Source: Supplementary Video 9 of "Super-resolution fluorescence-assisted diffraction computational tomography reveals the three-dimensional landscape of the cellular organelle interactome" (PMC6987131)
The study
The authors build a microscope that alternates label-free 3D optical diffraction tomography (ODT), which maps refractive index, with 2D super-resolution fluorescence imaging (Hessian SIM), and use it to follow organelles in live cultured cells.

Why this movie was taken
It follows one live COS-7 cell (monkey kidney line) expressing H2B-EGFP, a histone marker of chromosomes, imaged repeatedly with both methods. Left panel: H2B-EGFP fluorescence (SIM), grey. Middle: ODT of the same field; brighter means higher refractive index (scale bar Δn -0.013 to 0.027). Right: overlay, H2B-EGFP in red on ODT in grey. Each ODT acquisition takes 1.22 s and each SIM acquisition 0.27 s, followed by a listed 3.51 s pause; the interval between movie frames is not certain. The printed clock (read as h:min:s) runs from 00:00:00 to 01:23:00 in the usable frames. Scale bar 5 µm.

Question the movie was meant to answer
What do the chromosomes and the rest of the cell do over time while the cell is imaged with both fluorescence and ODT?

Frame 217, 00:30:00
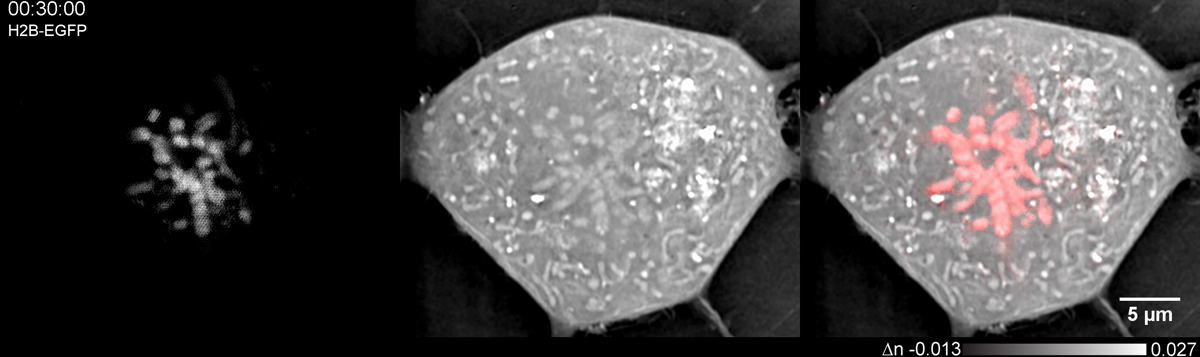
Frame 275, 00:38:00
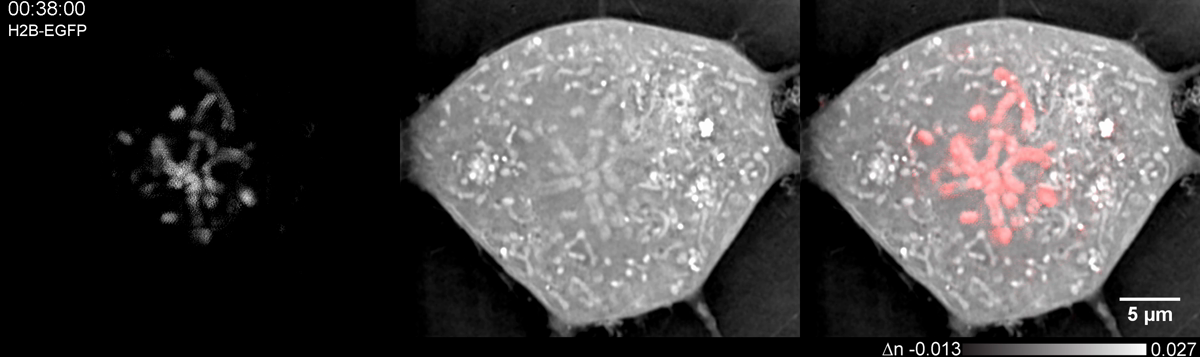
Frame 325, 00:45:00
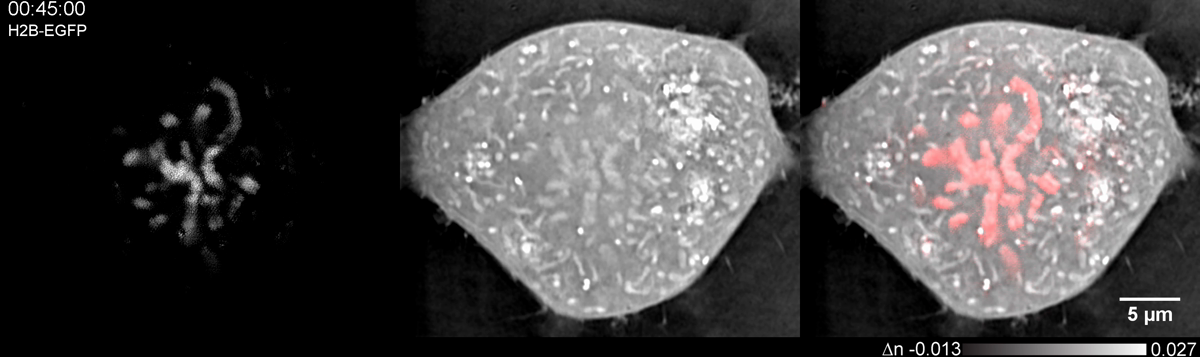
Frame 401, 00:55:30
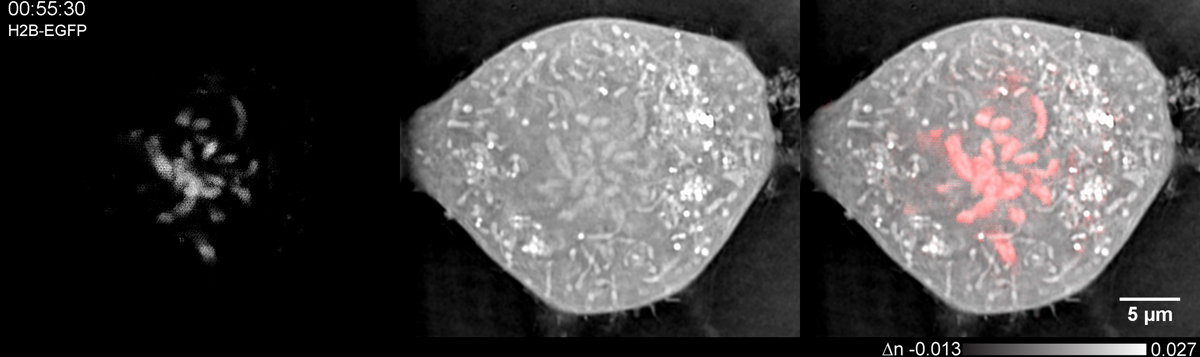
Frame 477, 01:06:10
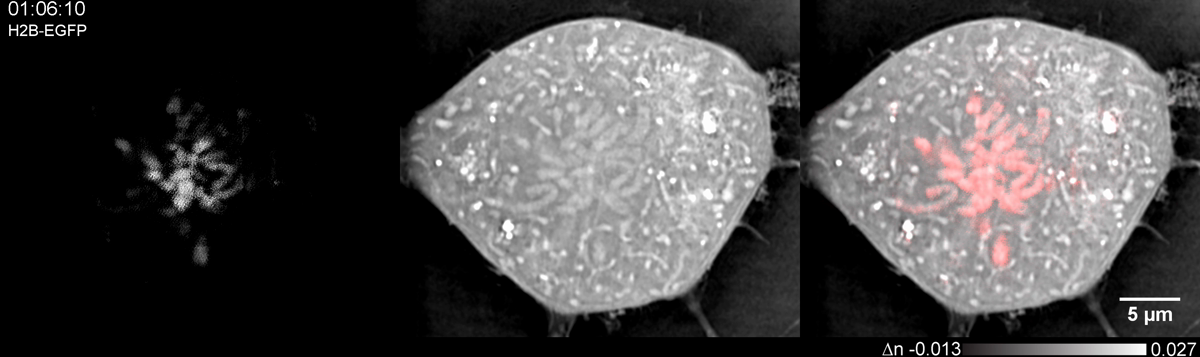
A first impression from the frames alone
Radial chromosome star lasts about an hour, with a recurring chromatin-poor centre and no plate or anaphase. Seen: from about 25-28 min to the end, H2B-EGFP arms radiate from a common centre. The centre is open around 27-30 min, filled at 38-66 min and open again from about 1:09:30. The refractive index map shows the same spokes, so this is not a SIM artefact. No plate or paired sister sets appear. Known: rosettes are normally a short stage on the way to a plate, whereas monopolar spindles can hold a radial array for hours. Inference: the candidates are a monopolar spindle (for example failed centrosome separation), a stalled bipolar spindle seen end-on, or a light-induced delay. The early band may partly be a different focal layer.

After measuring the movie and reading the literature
Imaged dividing cell stalls with chromosomes in star
One dividing monkey kidney cell filmed with super-resolution fluorescence kept its chromosomes in an irregular star and showed no side-on lining-up or separation in 83 minutes on the movie clock, which the authors already report as an arrest caused by the imaging.

Not testable first: one plane is shown, no spindle is marked, and no H2B-EGFP cell was left unlit. So pole number, a plate seen face-on, and light as the cause cannot be decided here. All that follows concerns one cell.

Chromosomes normally pass through a short radial stage after the nuclear envelope breaks down, then line up and separate. Here they are condensed from the first frame, and 0 of 499 unique frames show an edge-on plate or two separated sets in the plane: aspect ratio stays below 2, against 3.4-5.8 for synthetic plates, and the one high gap score is a defocused frame. A label-free cell of the same paper goes from an open-centred array to a band and separates at about 35-37 min.

The star is visible by eye in fluorescence and refractive index, and the set becomes rounder, from 1.63 to 1.09. My radial-order tests did not single out the star period; they also only weakly detected the obvious rosette of Video 2, so they decide nothing. The stated start is uncertain: focus jumps at frames 135-136 and spokes appear at once, at 18:40. The centre does open, at mostly 2.5-3.4 square micrometres from about 24 to 31 min, closes to below 1 from about 35 min, and reopens smaller and intermittently from about 1:05. The first opening is also dark in refractive index; the last is weak there, and isolated holes occur earlier too.

The best explanation is a prometaphase-like stall related to imaging. The authors report arrest in three of three SIM-imaged cells, show this cell in Fig. S11, and call the stage late prophase. Strong 488-nm light is known to prolong mitosis and delay alignment and centrosome separation in RPE1 cells. Against this, their dividing controls also lacked the label, and this cell was already in mitosis when filming began.

Monopolar arrays are round and rosettes are crescents, but this star stays lopsided, and separated rosette poles can look merged. I leave geometry open.

The duration needs care. The clock steps 10 s per unique frame, whereas the imaging table gives a 5 s cycle, and Video 2's clock is half that of Fig. 2g. If every cycle is shown, the movie lasts about 42 min, which would make this single cell much less unusual.

The main fact is therefore in the source paper. What remains is a better stage name, the central opening, and cautions about controls and clock.

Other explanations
Geometry (alternatives to one another, compatible with any cause):
1. Bipolar or rosette spindle, including a disc or plate seen face-on, about 50%. For: normal rosettes look radial with a clear centre (Video 2); rosette poles can lie in different planes and look unseparated; roundness in one plane fits. Against: outlying chromosomes remain to the end.
2. Monopolar or unseparated poles, about 30%. For: late aspect 1.09; monopolar arrays are circles while rosettes are crescents; centrosome separation is light-sensitive. Against: star remains lopsided; late centre weak in ODT; no marker.
3. Multipolar or disorganised spindle, about 20%. For: outliers and more than one bright hub. Against: one main hub.
Cause:
4. Expression or transfection stress, or a cell abnormal before filming, about 30%. For: no matched label control; radial order and mitosis already present at frame 1. Against: authors' 3 of 3.
Imaging:
5. Focal change makes the apparent band-to-star transition at 18:30-18:40, about 60% for that step only. It cannot explain the lack of in-plane anaphase.
6. SIM reconstruction artefact, below 5%: same spokes in ODT.

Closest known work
Nearest: PMC6987131 (source, opened): same cell, reports the arrest and blames SIM light. Left as new: only the prometaphase relabelling, the central opening time course and the clock and control caveats.
PMC10620154 (opened): strong 488-nm light in H2B-mNG RPE1 cells prolongs mitosis and delays alignment and centrosome separation. Same kind of cause; different line, a delay rather than an hour-long stall, centrosomes marked.
PMC5832872 (opened): defines the prometaphase rosette and compares it with the monastrol monopolar circle; example plate at about 24 min. Same geometry; spindle markers, no light damage.
PMC9393730 (opened): Eg5 inhibition gives monoastral spindles; no light.
PMC6912651 (opened): ODT of mitotic chromosomes under osmotic change; no arrest in the passages read.
PMC8718804, PMC12738901 (not opened; abstracts): phototoxicity assays involving mitotic timing.

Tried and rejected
Structure-tensor radial order and rod-orientation order with permutation null: came out against a distinct star epoch, but only weakly detect Video 2's obvious rosette, so undecided. Disc/annulus openness: no opening, misplaced centre; replaced by enclosed-basin measure. ODT frame correlation for 5 s versus 10 s interval: 0.83-0.93 against 0.90 in Video 8, no discrimination. Displayed SIM totals (5.9 to 5.4 units): display may be rescaled, so bleaching cannot be judged. Aspect-ratio plate test: works on synthetic edge-on plates only, blind to a face-on disc.

